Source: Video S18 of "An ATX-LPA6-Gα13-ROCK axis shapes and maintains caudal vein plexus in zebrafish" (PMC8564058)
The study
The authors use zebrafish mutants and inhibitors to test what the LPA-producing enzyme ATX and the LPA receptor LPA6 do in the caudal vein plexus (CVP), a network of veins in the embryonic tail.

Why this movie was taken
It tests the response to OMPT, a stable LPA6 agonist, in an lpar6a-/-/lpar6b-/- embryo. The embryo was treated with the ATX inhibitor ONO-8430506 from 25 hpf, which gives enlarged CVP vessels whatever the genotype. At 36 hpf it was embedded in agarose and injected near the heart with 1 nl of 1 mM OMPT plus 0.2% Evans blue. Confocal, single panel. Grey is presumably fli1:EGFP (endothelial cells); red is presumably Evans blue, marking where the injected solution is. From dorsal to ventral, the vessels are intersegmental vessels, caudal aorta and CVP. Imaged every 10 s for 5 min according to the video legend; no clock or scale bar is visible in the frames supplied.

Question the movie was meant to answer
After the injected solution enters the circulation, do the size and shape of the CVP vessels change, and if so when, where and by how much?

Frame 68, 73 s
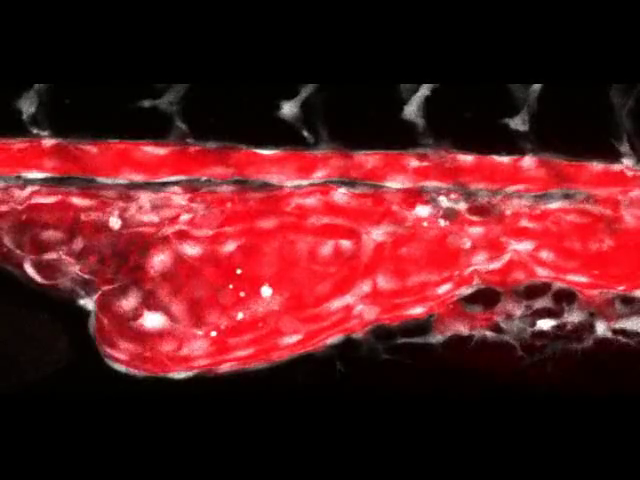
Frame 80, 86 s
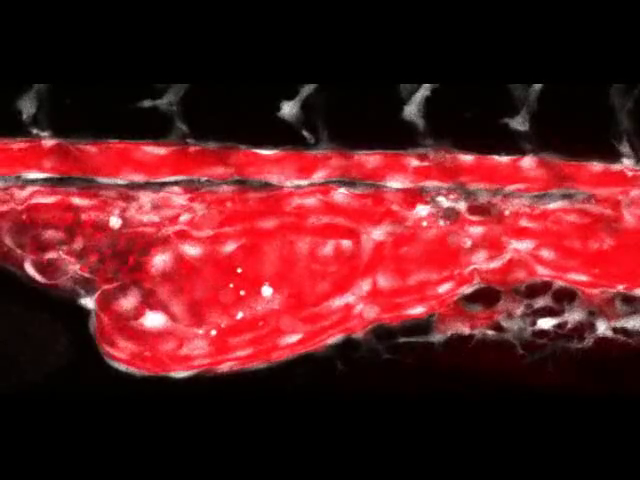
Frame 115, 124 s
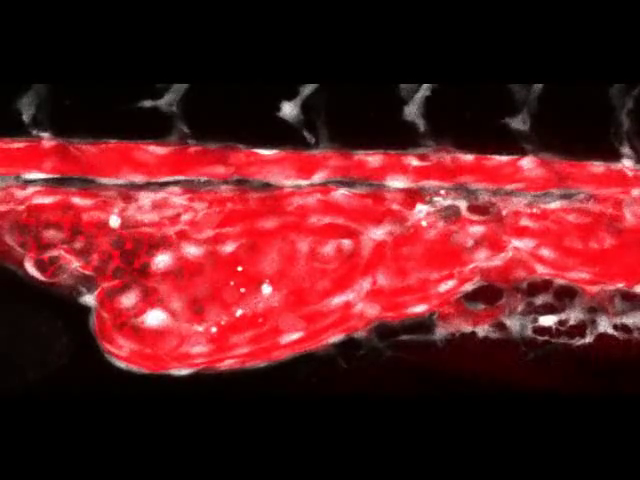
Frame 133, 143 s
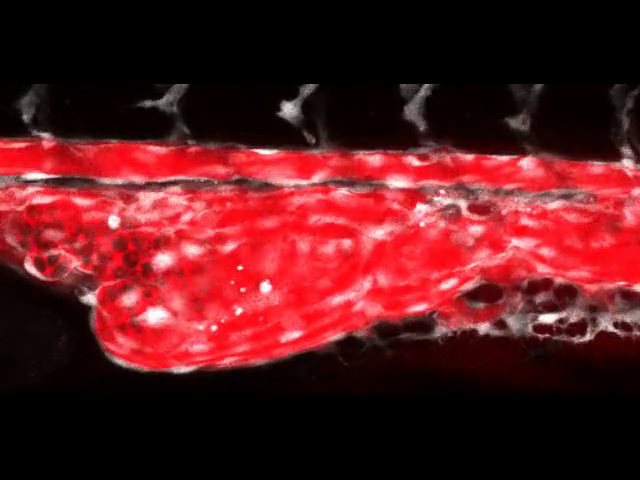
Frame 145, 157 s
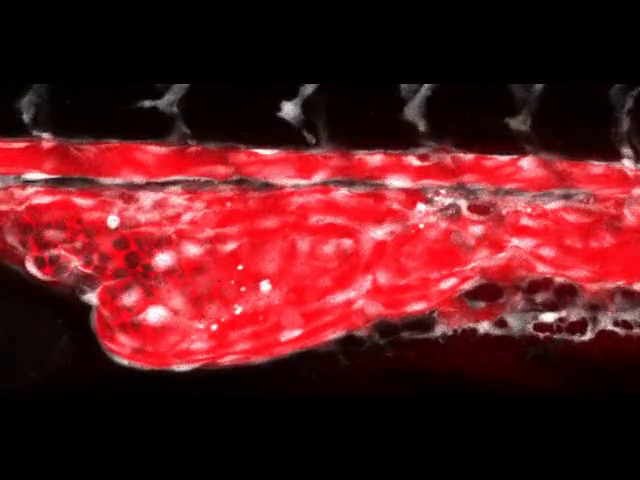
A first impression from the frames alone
A blood-cell jam appears to grow upstream from the headward outlet. Seen: dark cell-sized profiles first resolve at the headward end (about 73-128 s), then farther tailward beside the large nucleus (from about 180 s), and fill much of the rounded end by 240-300 s, while the tailward half of the sac stays largely free of them. Established: venous return runs headward. Inference: the resolved population spreads against the flow, like a queue behind a restricted outlet. Blocked outflow alone should distend the sac, yet it narrows, so inflow must also fall, the wall must contract, or fluid must leave another way.

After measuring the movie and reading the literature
Blood cells become visible head-first in sac
In one zebrafish embryo with a swollen tail vein, dark blood-cell-sized discs become visible first at the head end and later further back, but the film cannot show whether a jam is growing backwards or cells already there are being uncovered.

What cannot be tested comes first. The outlet is outside the field, there is no z-stack, and my attempt to trace mid-sac discs back in time failed. So the cause is inferred, from one embryo.

The observation itself holds in that embryo. Dark, cell-sized discs, most simply circulating red cells excluding the dye, separate first in the headward pocket and neck, later in the rounded end and mid-sac. Strict counts rise only from 12 to 20 at x 90-150 between images 12 and 46, while x 210-270 goes 0, 0, 3, 10, 10 at images 12, 24, 30, 40, 46 and x 270-340 reaches only 4. Pocket and neck discs can be followed by eye for many images, so those cells are slow or stopped. The detector fires on texture before image 10, and static texture alone gives 63-67% recurrence at image 9, so the persistence numbers are supporting rather than decisive.

Clipping is heavy tailward but does not alone create the order: the late pattern, scaled until the same fraction clips, would still show 7-9 discs at x 210-270 in images 15-27, where 0-1 are seen. Further tailward the test has little power.

Two accounts remain. In the first, cells already present are uncovered as the sac narrows (ventral edge 377 to 342 px at x=120) and dyed plasma thins. Fig 6D, the same embryo, supports this: a cross-section near x=240 shows a dark core on the deep side from 100 s, which is before discs appear there in projection if images are 5 s apart. Against it, dye at x=240 had barely dropped when discs appeared (229 to 214), the tailward half lost dye and narrowed too but shows few discs, and the core may be light loss with depth. In the second, a queue grows from a restricted outlet. The order and the few tailward cells fit, but no cell was seen arriving and stopping. I give about 45% and 25%.

None of four other movies repeats the pattern, but they are clipped, dim or differently treated, and no second embryo of this kind was available.

The paper reports slow venous flow when ATX is lost and plots only vessel axis; the discs are visible in Fig 6D but not discussed. Red-cell build-up in this plexus is known from slc39a5 morphants (PMC7653363). Only the head-first order is left as new. The raw z-stacks would separate the accounts.

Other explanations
1. A queue growing upstream from a restricted headward outlet; about 25%. For: head-first order, persistent cells, few discs tailward after unclipping, clipping alone insufficient. Against: 0 cells were seen arriving and stopping, no outlet narrowing was measured, the sac shrinks.
2. Cells were already concentrated in the headward blood because dye entered from the tail with cell-poor plasma; about 15%. For: dye reaches the tail first and the head last and faintest; few cells tailward. Against: does not alone explain the later tailward rise.
3. Sedimentation or margination in near-stalled blood; about 5%. Deep dark core fits; untestable without orientation or z-stacks.
4. Pure red-channel saturation or bleaching; about 5%. Saturation is heavy, but the clip simulation predicts discs where 0-1 were seen.
5. Something else; about 5%.
All percentages are judgement.

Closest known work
PMC7653363 (opened, passages) is the nearest outside paper: red cells accumulate in the caudal vein plexus of slc39a5 morphants with normal heart rate. Same site and cell build-up; different cause, and no head-to-tail order in the passages read.
PMC8564058 (opened; source): same embryo and slow venous flow when ATX is lost; does not describe the cells after OMPT.
PMC8594921 (abstract only): red-cell clots in the plexus of smarca5 mutants.
PMC5054008 (abstract only): modelling of red cell motion in the plexus.
Two searches for upstream red-cell jams and for LPA or OMPT with red-cell aggregation showed nothing closer.
Left as new: only the head-first order in which the discs become visible, in 1 embryo.

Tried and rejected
Saturation as sole cause: rejected by the clip simulation for x 150-270; little power further tailward. Drift as cause of narrowing: rejected. Low-threshold detector: many false positives, replaced by a stricter one that still misfires early. Frame-to-frame correlation as a test of arrest: uninformative, since the aorta gave 0.98-1.0 from static structure. Back-tracking of discs: crashed and could not be rerun within the call limit. Aortic flow and heartbeat: not measurable at this frame rate.

